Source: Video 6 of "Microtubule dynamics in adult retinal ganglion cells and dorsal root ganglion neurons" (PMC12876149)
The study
The authors culture retinal ganglion cells (CNS) and dorsal root ganglion (DRG) neurons (PNS) from the same adult female Sprague-Dawley rats, electroporate them with EB3-GFP, and film microtubule growth as neurites regrow on poly-L-lysine and laminin.

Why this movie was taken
It belongs to a set in which EB3-GFP and mitochondria (MitoTracker) were recorded in the same DRG neurons, partly as a check on cell health. This file should be the EB3-GFP channel, shown in greyscale as a single panel; the mitochondria are in a companion movie. EB3-GFP binds the growing plus ends of microtubules. The file has no caption, so its identity comes from its number and a figure legend. Spinning disk confocal, 100x objective. DRG neurons were filmed 1 to 3 days after transfection; the day for this cell is not given. The methods state one frame every 3 s for 3 min, but this file has 81 frames, so its timing is uncertain. No clock or scale bar is visible in the first and last frames.

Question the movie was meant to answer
How is the EB3-GFP signal arranged in DRG neurites, how does it change over time, and how does it relate to the mitochondria?

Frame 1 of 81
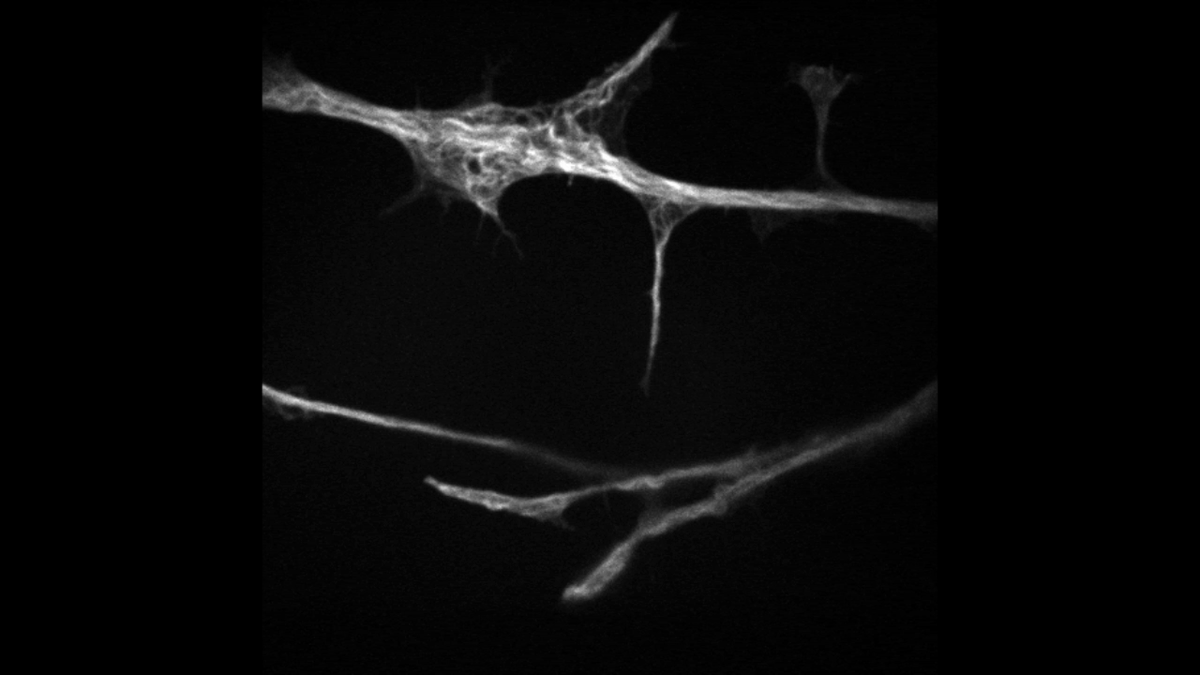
These adult DRG neurons are regrowing neurites on laminin, and microtubules are the backbone of that growth: they bundle along shafts, carry organelle traffic, and must splay apart and enter new protrusions for branches to form. In other neurons, EB3 at modest levels recognises the GTP-like cap of a growing microtubule and appears as short moving comets that vanish when growth stops. Here EB3-GFP instead decorates long stretches of microtubules, drawing continuous filaments and bundles; probably expression is high enough to bind the lattice, so the signal reports the array as much as its growing ends.

The upper neurite carries tight parallel bundles that loosen in a flattened expansion into wavy, looping and crossing microtubules. No nucleus is evident, so this is more likely a branching region than a soma. Microtubules funnel from the shaft into side branches, one of them long and thin, while a fainter branch ends in a small spread growth cone. Fine filopodium-like protrusions fringe the expansion. Of two neurites below, one ends in a blunt, well-labelled tip and the other is cut off by the edge of the recorded area. The largest dark gap in the network holds no mitochondrion in the companion movie of the same cell, so it is probably another organelle or a vacuole. The movie can test whether ends grow, bundles rearrange, or branches advance; one frame shows none of these.

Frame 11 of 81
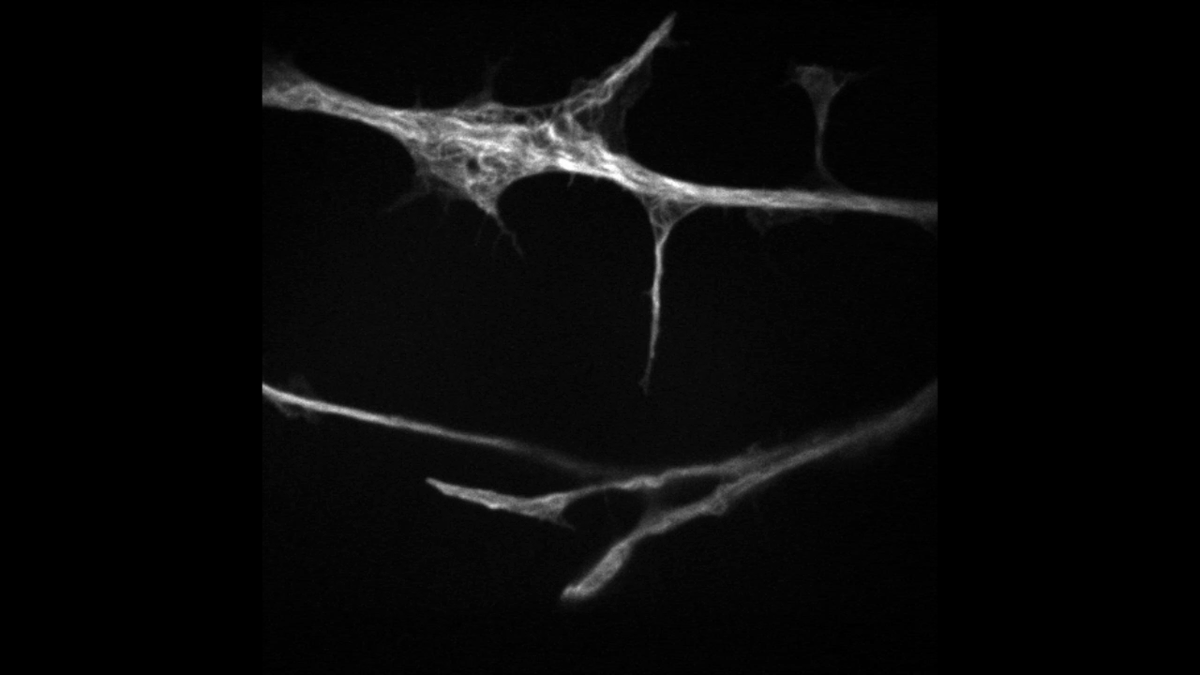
The neuron holds its microtubule backbone steady while microtubules inside it keep growing and its thin membrane remodels. The thick bundles keep their courses, and neither the long side branch nor the blunt tip below advances measurably in what would be about 30 s at 3 s per frame. Inside the side branch, however, brighter spots of EB3-GFP move toward its tip, clearest near the outer end of its strong signal from frame 6. Each covers a little under 1% of the branch's length per frame. They are probably growing plus ends seen above a labelled lattice, so the branch is stationary outside but not inside.

The edge changes too. The veil on the middle neurite grows taller, the veil under the shaft alters its outline, and the small growth cone keeps ruffling and spiking at its corners while its neck stays in place. Actin probably drives this, as in other growth cones, with EB3-GFP marking the veils only as dilute soluble protein; actin is not labelled here. Within the expansion, loops around the dark gap shift subtly, consistent with microtubules bending or sliding, though focus could contribute.

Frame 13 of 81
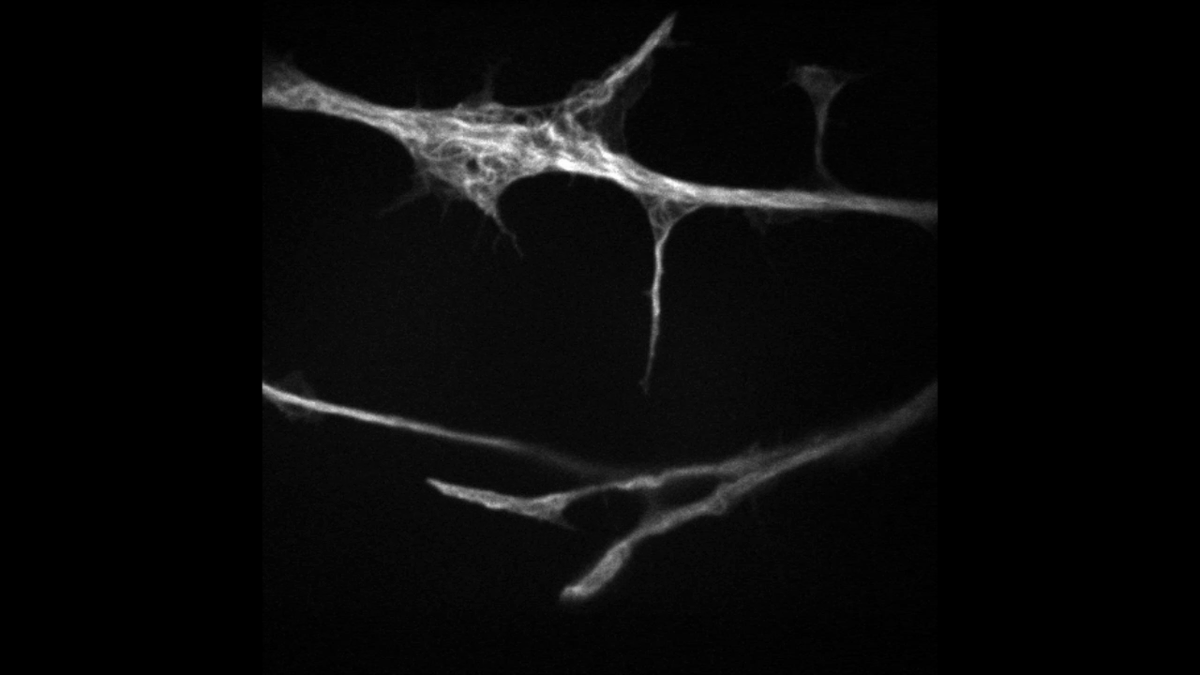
The microtubule array is essentially unchanged, while the thin protrusions around the expansion keep probing. The bundles, the loops around the dark gap, the long side branch and the blunt tip below hold position over two frame intervals (about 6 s at the stated rate), so nothing here indicates bundle transport or branch advance.

At the expansion's lower edge, the faint protrusion pointing away from the shaft lengthens slightly in successive frames, and a short spike beside it becomes more distinct. The forked protrusion nearby keeps its length. Neighbouring filopodia thus seem to behave independently, as expected if actin assembly and retraction are balanced locally in each one; the spike could also be partly a focus effect. No bright filament visibly enters the lengthening protrusion, so its extension probably does not depend on microtubule entry at this stage. In other neurons, most such filopodia retract, and those that capture microtubules are more likely to become branches.

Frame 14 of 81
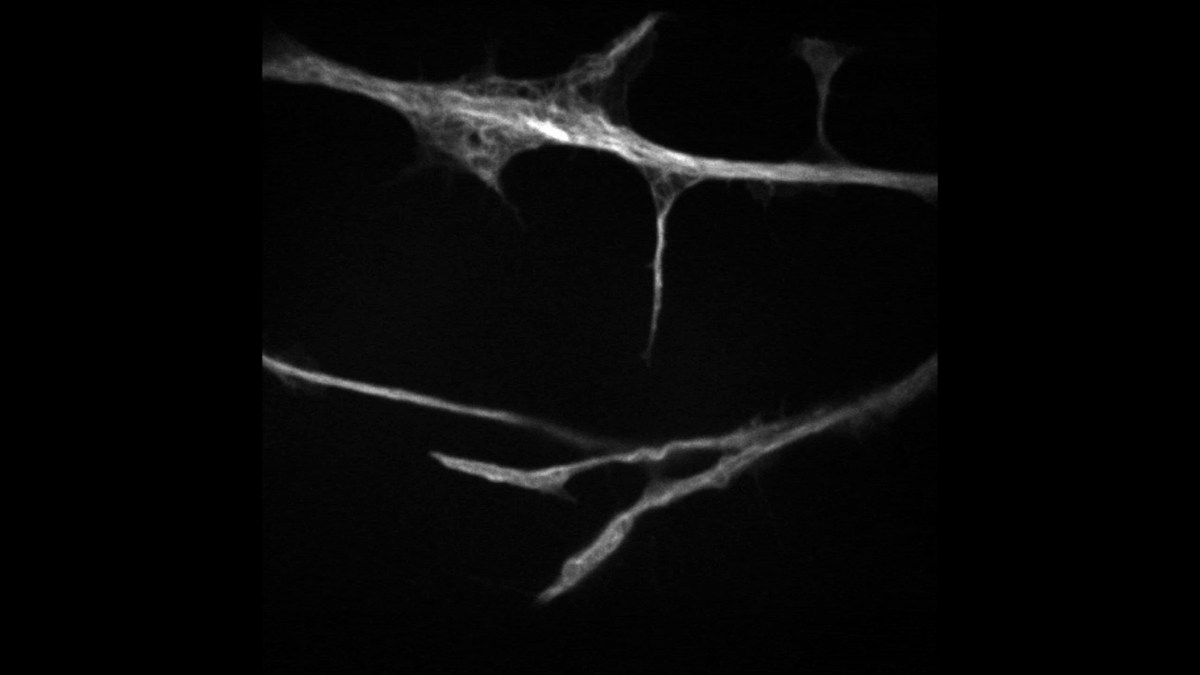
The neurons probably did not reorganise here. The whole field moves together and the focal plane shifts, most likely a stage adjustment. The companion mitochondrial channel jumps at the same frame and its mitochondria keep their places, so a long gap is unlikely. The long side branch and small growth cone keep their length, and the loops around the dark gap survive.

The refocus does show that the array is layered. The compact bundle along the expansion's lower margin, already bright, sharpens and brightens, while the looping network and basal filopodia dim. Dense parallel microtubules therefore probably run above flatter loops spread near the laminin, as if a through-tract crosses a region where other microtubules splay apart. Mitochondrial signal at the same spot brightens with the bundle, as a change of depth would do and new EB3 binding would not. The fading of thin structures should not be read as filopodial retraction.

The lowest neurite is still cut off by the edge of the recorded area. The field shift only exposes a looped swelling and a narrower stretch beyond it, so its tip and its growth cannot be judged.

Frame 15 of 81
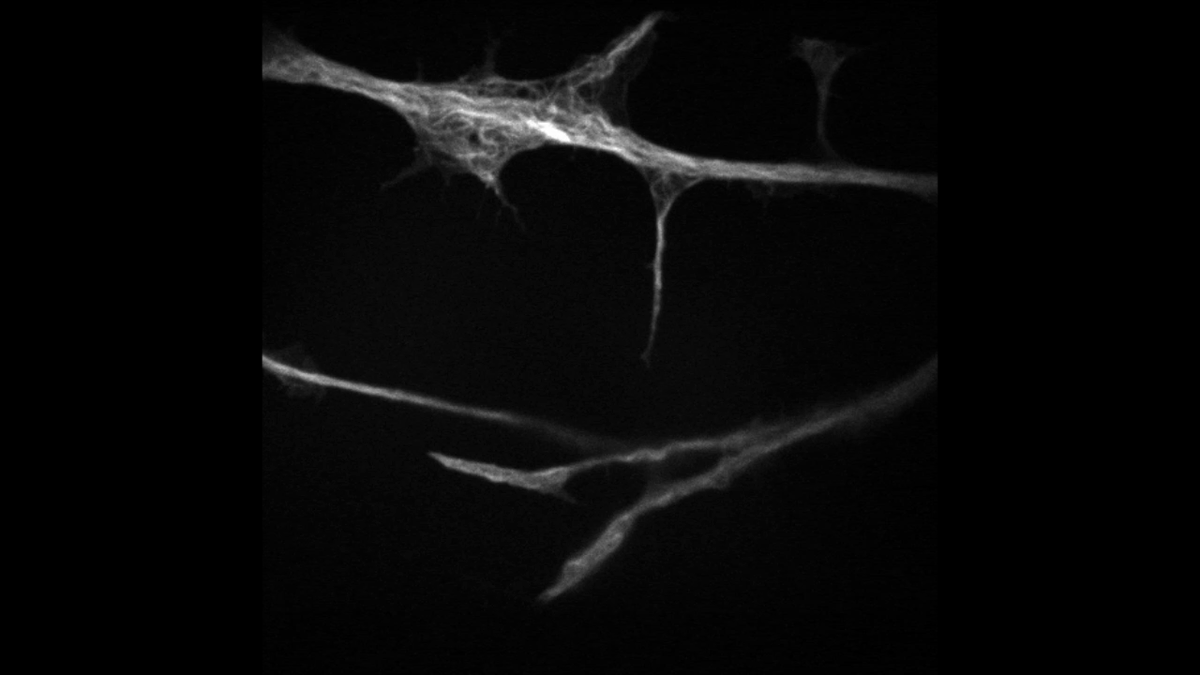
The neurons keep the same architecture, and the filopodia that seemed to fade persisted: as focus returns toward the laminin, the long protrusion and its forked neighbour reappear at the expansion's lower edge, along with fine spikes above it and a thin veil beside the middle neurite. Their joint return across separate neurites fits focus far better than simultaneous regrowth. The looping microtubules sharpen too, still curving around the same dark gap, so this part of the array was not dismantled.

The lowest neurite and the neck of the small growth cone soften slightly, suggesting that they lie higher, perhaps spanning between adhesions. The compact bundle, however, stays very bright while the flat loops are sharp. That weakens my earlier reading of it as a separate upper layer; it probably has many microtubules stacked through the depth, although local EB3-GFP enrichment remains possible. Neither the long side branch nor the one lower tip in view advances clearly.

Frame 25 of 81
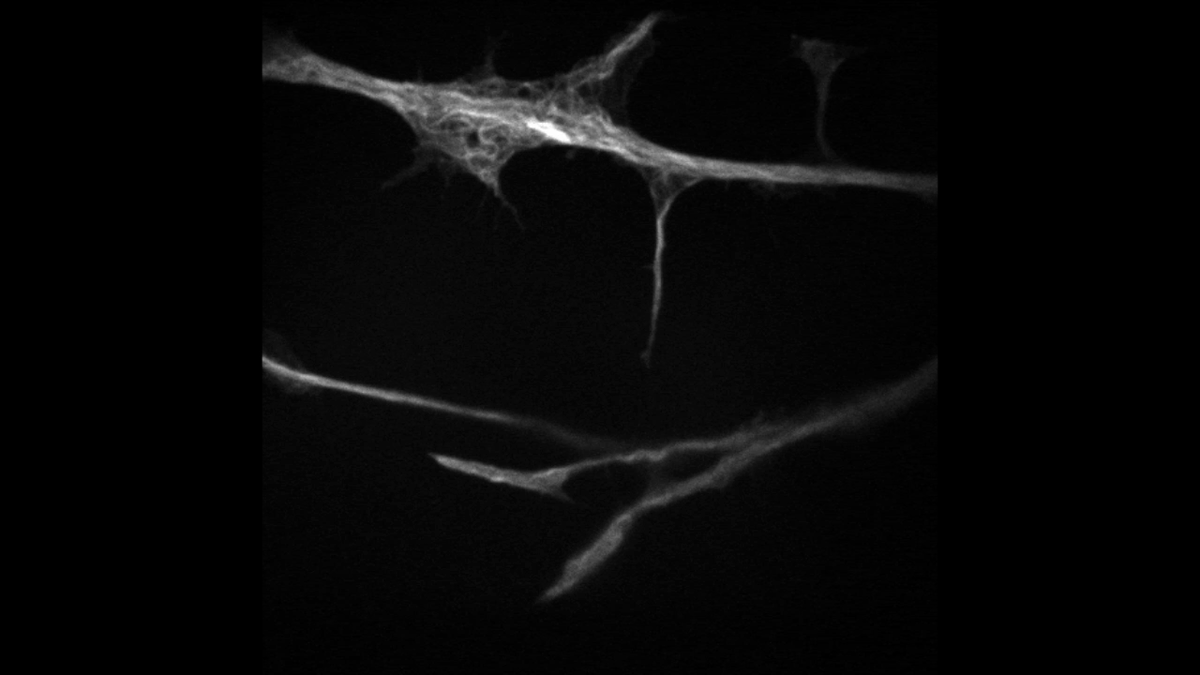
The expansion's curved microtubules are being slowly remodelled while the through-bundle stays fixed. Beside the persistent dark gap, a hooked filament takes on an S-like curl and then flatter, rounded loops below it. Its shape drifts progressively over ten intervals (about 30 s at the stated rate) while the neighbouring bundle holds its position, so this supports real bending better than the small early shifts did, though some focus change may contribute. Motors sliding microtubules whose ends are held, or polymerisation against an obstacle, could buckle them this way. In the companion movie a hook-shaped mitochondrion beside these loops leaves view in frames 21-25, so a moving organelle could also push them.

Inside the long side branch, spots of brighter EB3-GFP again move toward the tip, each fading as another appears behind it. They fit growing plus ends, yet the tip does not advance.

On the concave margin beneath the compact bundle, a short spike thickens into a slightly swollen protrusion with no resolved filament inside, consistent with actin-led probing. The veil beside the middle neurite also shifts its outline along the shaft.

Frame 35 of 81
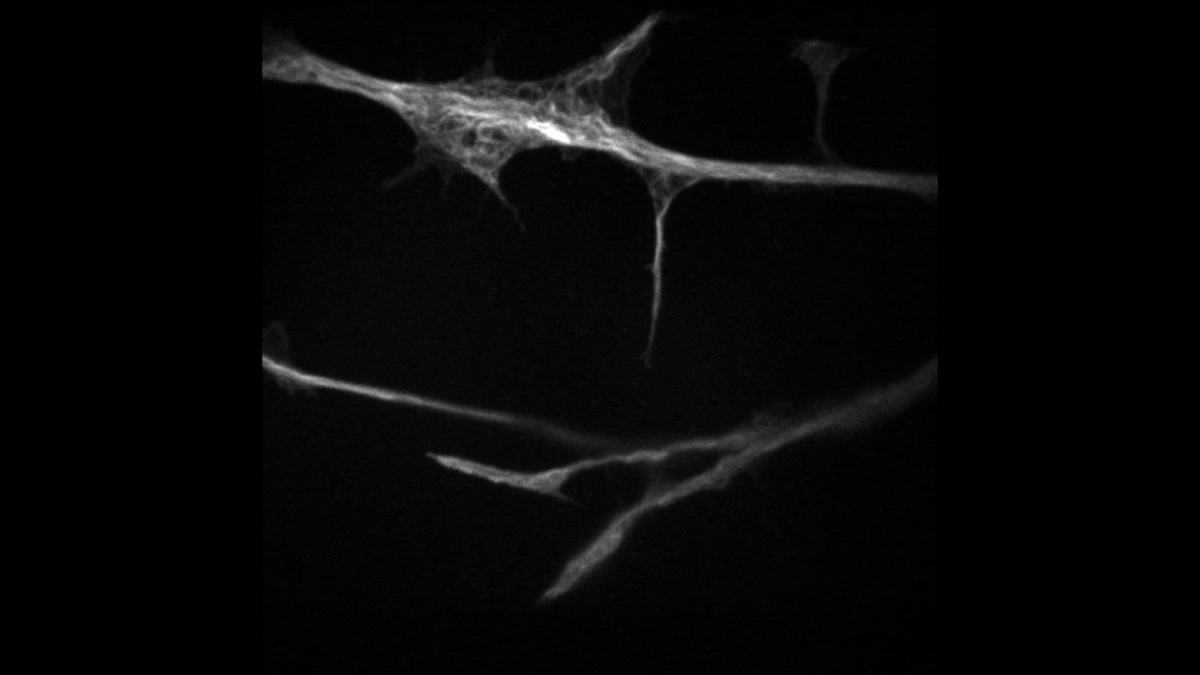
The neuron starts to send microtubule growth into a protrusion. At the expansion's lower edge, a stretch of strong EB3-GFP begins to push out of the base of the tapered protrusion from about frame 30, while the signal behind it stays constant, which argues against focus. In the long side branch another bright spot travels toward the tip between frames 26 and 34, covering just under 1% of the branch's length per frame. Its tip still holds position, so plus-end growth has not become outgrowth.

In the expansion, the rounded loops beside the dark gap soften into flatter, crossing arcs with a second small gap between them. The change is gradual, which fits filaments that bend or slide past one another; disassembly or a slight focus change could also remove a loop from view. The through-bundle stays put, so the forces seem local.

The peripheral membrane follows its own course. The short protrusion under the compact bundle broadens into a small flap, and the veil beside the middle neurite resolves into a thin-rimmed, rounded lobe, probably an actin ruffle. The small growth cone flattens and sends fine spikes to both sides without moving its neck.

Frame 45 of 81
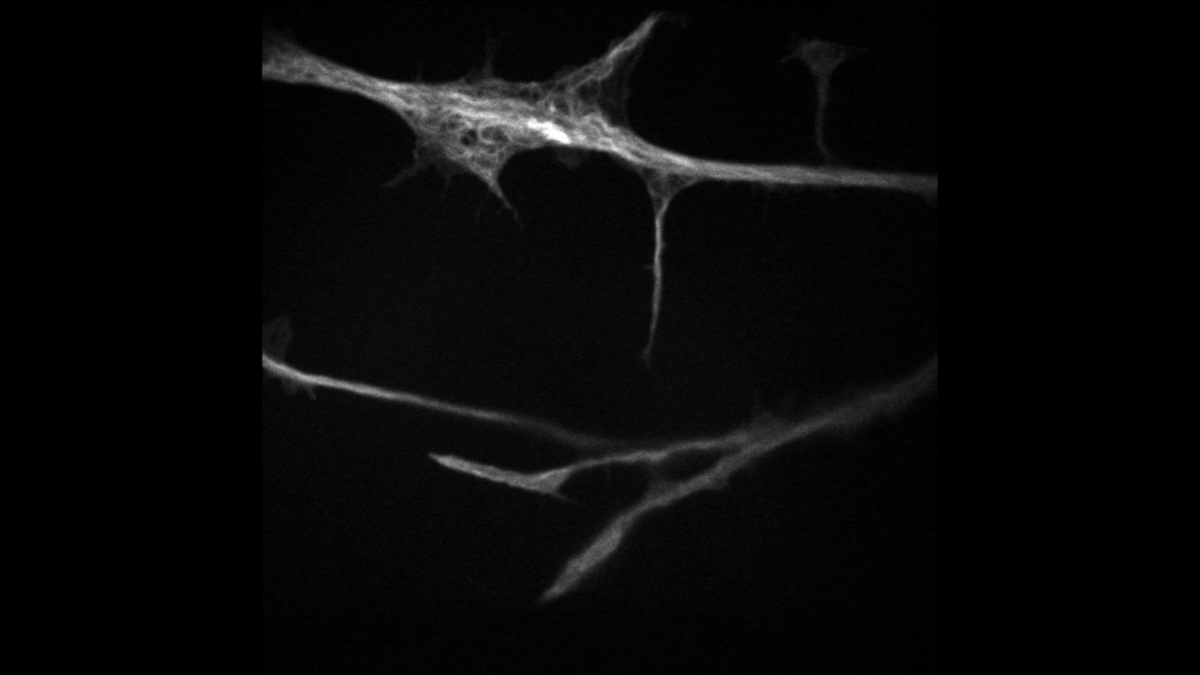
A microtubule, or a few, probably grows out along the tapered protrusion at the expansion's lower edge. The front of strong EB3-GFP advances steadily through this interval to just short of a kink about halfway along, at roughly the pace of the spots in the long side branch, while the protrusion's far tip stays put. In the side branch the end of the strong signal also creeps outward, with a bright spot at its front, until about frame 45. The branch itself does not lengthen.

The actin-rich edge changes as well. The flap under the compact bundle widens into a shallow, faint veil, while the bundle above holds its course and sends no resolved filament into it. This fits a small lamellipodium spreading from the shaft, probably by branched actin assembly, with dilute EB3-GFP filling it. The middle neurite's lobe becomes a fuller veil with a short spike on the opposite side, and the membrane where the lower neurites meet also becomes spikier. Such scattered activity suggests local actin control rather than one wave along the neurites.

In the expansion, a ring becomes clearer around the persistent gap, beside another curved loop. The companion movie shows no mitochondrion in that gap.

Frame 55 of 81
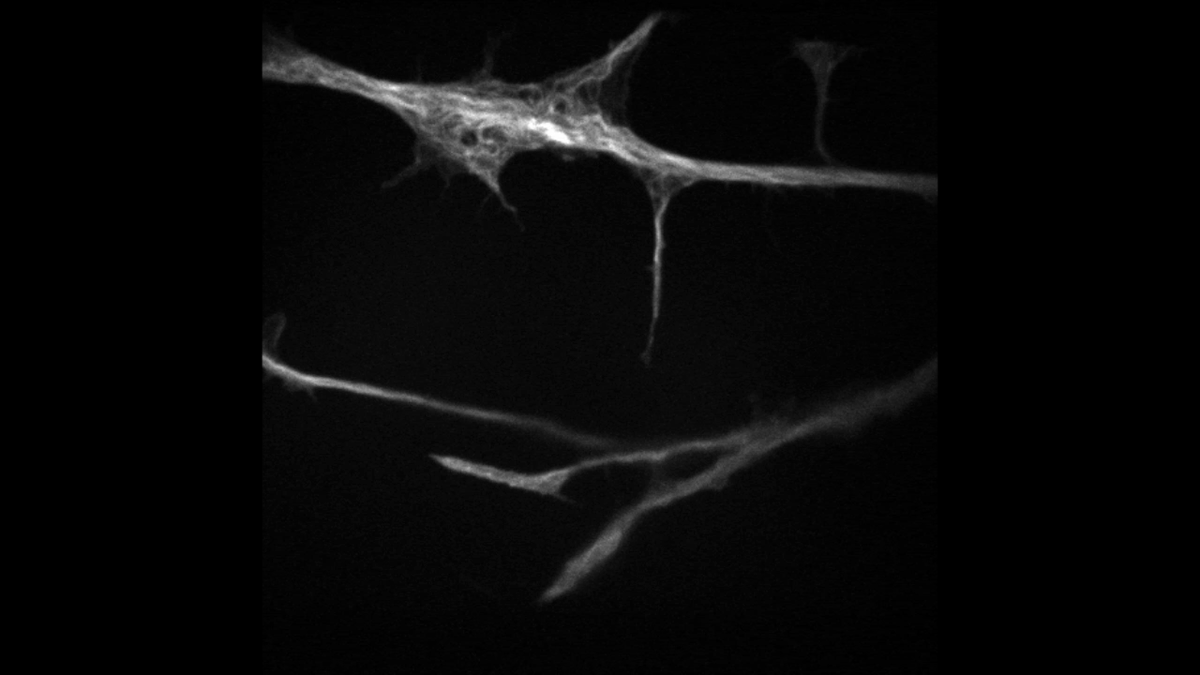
The microtubule growth into the tapered protrusion reaches the kink and stops there. Strong EB3-GFP now extends to the kink, where the signal is about double its level before the advance began, but the far half of the protrusion stays faint and its tip does not move. A second, thicker stretch of signal near the base withdraws, so ends grow and shrink within the same protrusion. This matches dynamic instability and is the step that favours branching in other neurons, although microtubule-containing branches can still regress [PMC8440873].

The peripheral membrane now withdraws in two places, which suggests that these small lamellipodia are short-lived probes. The veil under the compact bundle thins, and its remains gather into a narrow, brighter ridge close to the shaft. The middle neurite's full veil narrows into a slender, thin-rimmed loop. Both look like ruffles folding back as actin-based protrusion gives way to retraction, though lifting out of focus could add to the effect.

The rings beside the dark gap persist, and a small ring sharpens at the upper branch's base. In the long side branch a new spot sets out toward the tip from about frame 48, while near the tip a weaker bright patch moves back toward the base. The branch does not lengthen.

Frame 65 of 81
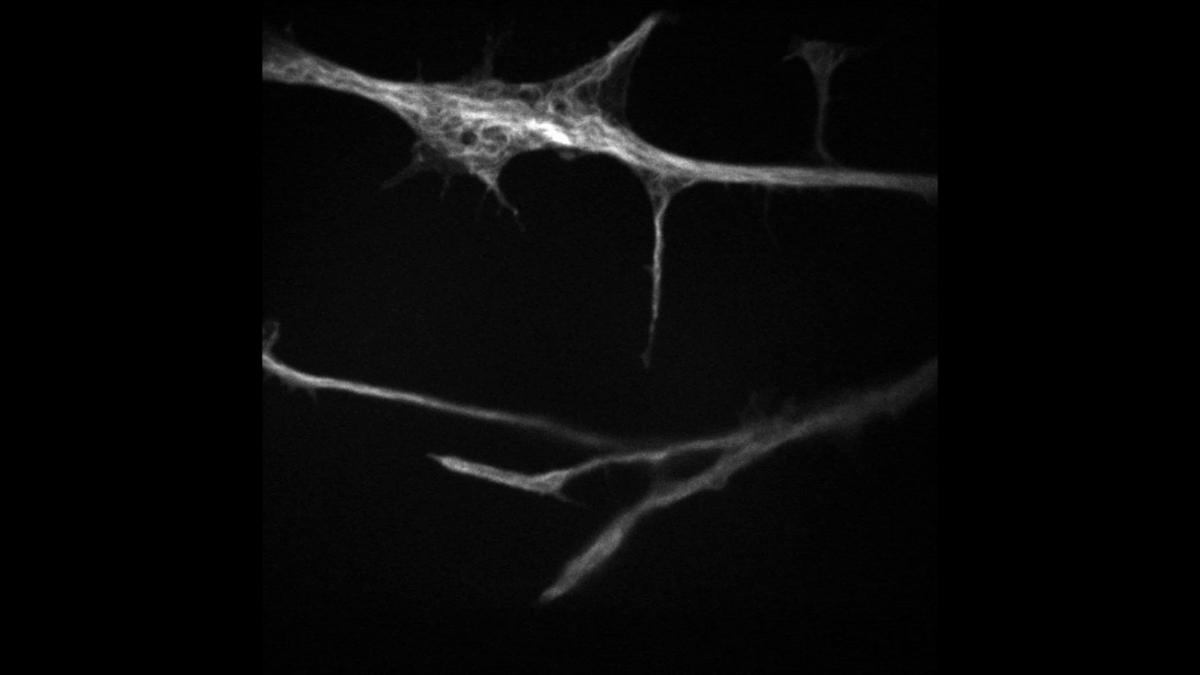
The neuron has not yet turned its most promising protrusion into a branch. At the expansion's lower edge, the tapered base slims and leaves a thinner strand of EB3-GFP ending in a small bright spot at the kink. The far tip stays put. The spot sits where the advancing signal stopped, so it may be a stalled microtubule end; its steady position means it is not growing on.

Inside the long side branch a spot that set out earlier keeps travelling toward the tip, while the weaker patch nearer the tip continues back toward the base. The branch keeps its length, so growth at plus ends is still not matched by outgrowth.

Inside the expansion, the curls beside the dark gap open into a broader arch while the through-bundle holds, again favouring local bending or sliding. The ridge under that bundle shrinks to a compact bright remnant close to the shaft, and the middle neurite's loop shortens and folds, continuing their withdrawal. Meanwhile faint lobes spread where the lower neurites meet, and a thin filopodium under the shaft, opposite the small growth cone, becomes distinct, so protrusion and retraction remain locally controlled.

